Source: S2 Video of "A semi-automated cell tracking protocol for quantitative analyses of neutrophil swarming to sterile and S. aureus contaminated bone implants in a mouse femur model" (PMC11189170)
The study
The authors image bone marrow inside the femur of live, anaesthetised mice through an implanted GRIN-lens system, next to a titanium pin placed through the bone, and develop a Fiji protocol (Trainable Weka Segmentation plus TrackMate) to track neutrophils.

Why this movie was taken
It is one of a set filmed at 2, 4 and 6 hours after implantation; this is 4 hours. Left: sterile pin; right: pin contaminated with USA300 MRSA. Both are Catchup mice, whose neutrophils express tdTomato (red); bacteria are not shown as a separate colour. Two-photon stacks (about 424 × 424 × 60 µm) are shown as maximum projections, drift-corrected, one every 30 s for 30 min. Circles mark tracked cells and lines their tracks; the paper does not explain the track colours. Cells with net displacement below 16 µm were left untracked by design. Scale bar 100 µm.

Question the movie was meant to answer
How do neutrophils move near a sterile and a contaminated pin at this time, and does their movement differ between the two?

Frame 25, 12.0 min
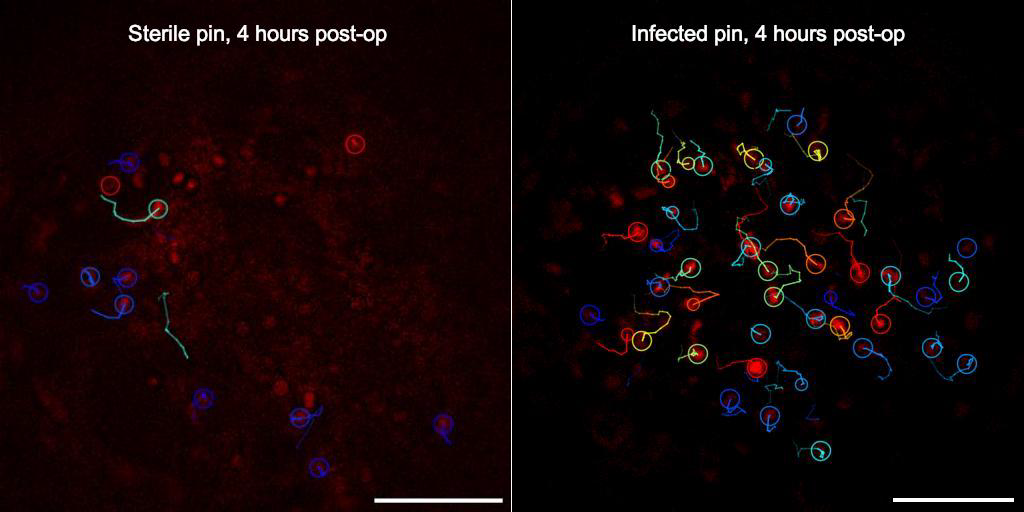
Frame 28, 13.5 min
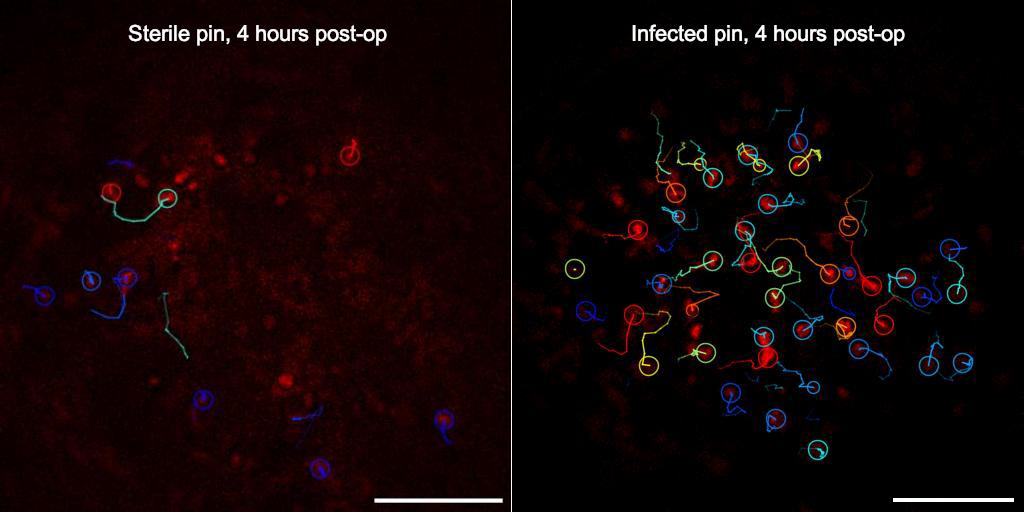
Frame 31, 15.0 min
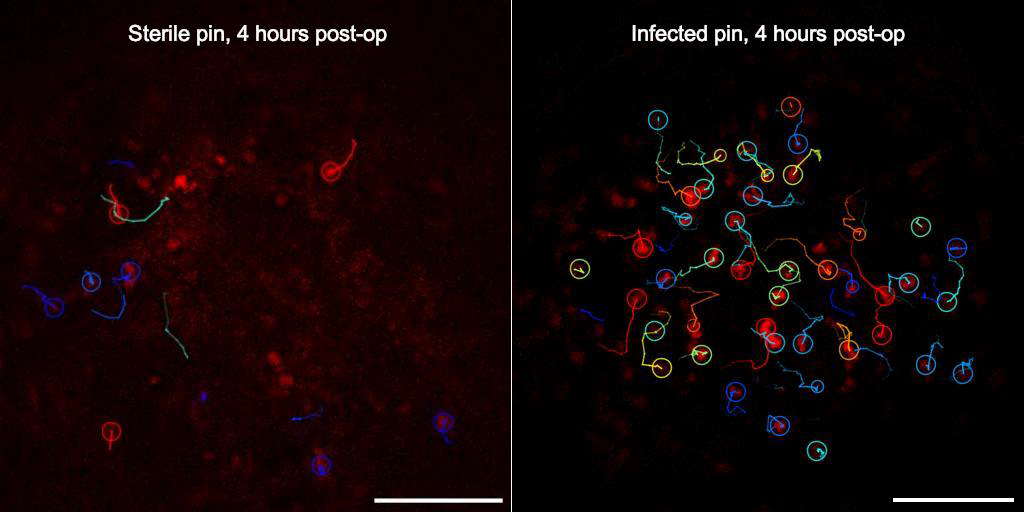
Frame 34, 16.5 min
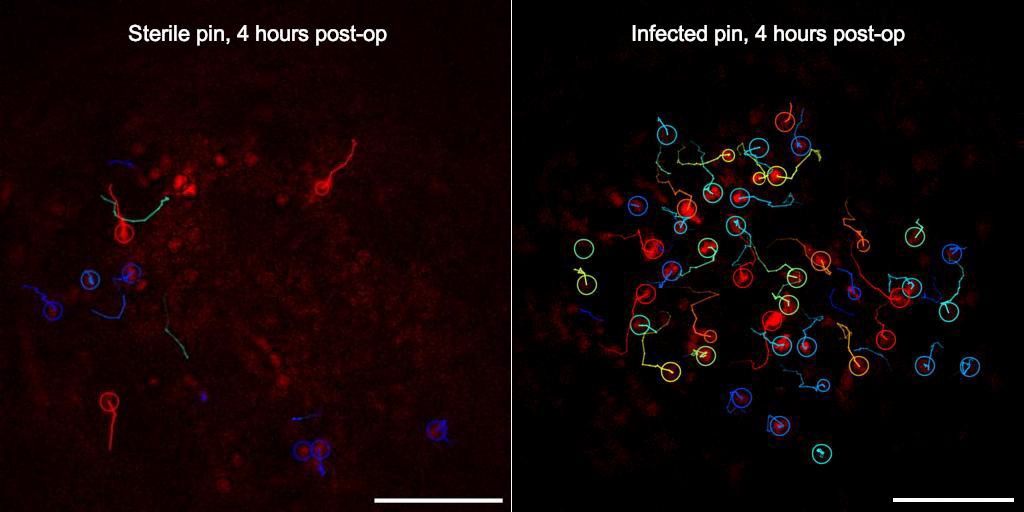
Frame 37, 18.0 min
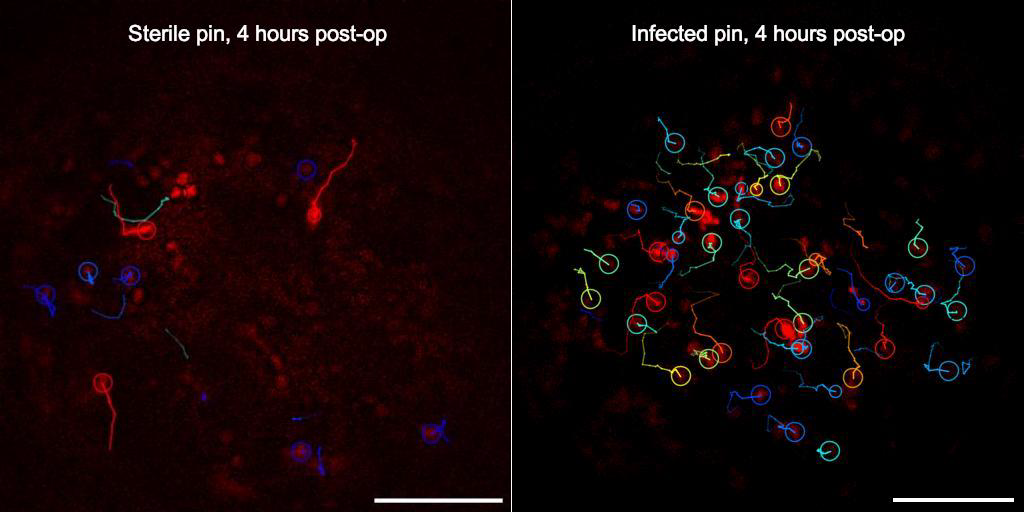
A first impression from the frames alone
The longest-lasting neutrophil group sits beside the sterile pin and is invisible to the tracking rule. Seen: two bright bodies appear by 12.0 min, a fast cell runs up and stalls, and three or four touching, shape-changing bodies remain to 29.5 min. They are uncircled, because cells displaced under 16 µm are left out. Inference: the cut-off designed to remove stationary cells also removes arrested cells, the very state expected in a swarm core, so counts of tracked cells can miss clustering. A damage focus, niche or vessel might hold them. A confound: other bright cells low in the same field fade before and around this time, so a small axial tissue shift may have brought the group into view.

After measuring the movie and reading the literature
Untracked neutrophil group beside a sterile pin
In one movie of a germ-free pin in a mouse femur, three to four neutrophils gathered at one spot and stayed for the rest of the film, and the tracking left them out, mostly because touching cells cannot be told apart and partly because they barely move, both limits the authors already state.

What cannot be tested comes first: without the raw Z-stack, neither the depth of the group nor what holds it there can be settled, and only one sterile mouse is shown.

What is seen: neutrophils gather at one spot in the upper left of the sterile field. Two bodies stand there at 11.5 min, three by 17 min, and three to four at 29.5 min. Spot area rises from about 2-23 to 179-299 pixels while the centre stays within about 7 µm. One dim body was there from the first frame. The group is not uniquely long-lived: a sterile group at 2 h and infected groups last as long or longer, and another window of this same field carries slightly more uncircled signal over the film.

Why it is invisible is only half as the first reader said. The one circled cell that reaches it in S2 is followed for about 42 µm and its track stops on contact. In S6, the same recording tracked by hand, three cells head for the spot; two are seen reaching it, one is dropped short, and the group stays uncircled. Ending tracks at contact is the written rule. When I linked the bodies with no cut-off, 2 of 4 tracks had net displacement under 16 µm and would have been removed, and 2 of 4 exceeded it. Both rules therefore matter.

A depth shift remains a partial confound. Upper-left background rises 24-31%, parts of the lower field fall, and neighbouring spots brighten at about the same time. It cannot make cells walk in sideways, but it may have revealed the founders.

The paper declares the blind spot: slow cells are excluded by choice, subtraction removes stationary cells 'and the nidus', and merging shortens tracks. The group is visible, uncircled and undiscussed in Fig 3A. Fig 2 appears to show the 2 h sterile field and Fig 4 concerns bacteria; neither shows this group. Clusters at sterile wounds are well known in zebrafish, and swarming at mechanical wounds in mouse colon.

One lead was not found in print. The registered spot is again among the busiest at 6 h (99.9th percentile), but only at the 88-91st at 2 h. Of eight busy 4 h windows it alone passes the 99th percentile at 6 h, yet the maps correlate 0.42 without it, so a cell-rich arc explains part of this.

Overall: a real small cluster, a declared blind spot, and a weak one-mouse hint of site re-use. Low to modest interest.

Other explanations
1. The 16 µm cut-off alone: 20%. For: 2 of 4 relinked bodies fall below it, and the legend. Against: the other 2 of 4 exceed it; the arriving cell was tracked until contact; hand tracking also leaves the group uncircled. That last point is not a clean test, because hand tracking was done after minimum-projection subtraction and may have skipped slow cells by choice.

2. Axial shift as main cause: 15-20%; likely a minor contributor. For: background up 24-31% upper left; neighbouring spots at (155,173) and (218,175) brighten around frames 24-36. Against: right half flat (0.93-1.02), stepwise growth over 6 min, lateral arrivals. Decisive test (raw Z-stack) cannot be run.

3. Stationary autofluorescent tissue: 5-10%. For: a dim body from frame 1. Against: shape change and added bodies.

4. Self-amplifying swarm round a dying cell: 10%. Against: only three to four cells, and a bright tracked cell passes within about 50 µm without joining. No death marker.

5. Normal resting place or vessel: not separable from 4. These overlap and need not sum to 1.

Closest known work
Nearest opened: PMC11189170 (source): same movie, same blind spot stated in general terms. Left over: this particular group, its arrivals and the 4 h/6 h site overlap.

PMC8298094 (opened in passages): at zebrafish tail wounds neutrophils form transient clusters (<1 h) that dissipate and re-form, or persistent swarms averaging 2.17 h around a pioneer that stops and rounds up. Same: clustering at sterile injury with inward arrivals, and re-forming clusters. Differs: organism, tissue, size, death shown.

PMC9802210 (opened in passages): swarming at biopsy wounds of mouse colon at 6 h, with similar neutrophil numbers in germ-free mice. Same: mouse, mechanical injury, hours after wounding. Differs: gut, no implant, massive recruitment.

Abstracts only: PMC7372224, PMC6856356, PMC10777075 (dense clusters are hard to resolve), PMC5735140 (LIMB method).

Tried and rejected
Saturation and repeated frames: rejected. Unrestricted phase correlation gave low zero-shift values, so registration was redone with the group masked. Infected panels did not register across times (0.22-0.25), so site re-use is untestable there. The trio detector and the body relinking are approximate: overlays hide circled cells and touching cells swap identity. My earlier statement that the group is mainly lost by merging was softened after relinking put 2 of 4 bodies under the cut-off.

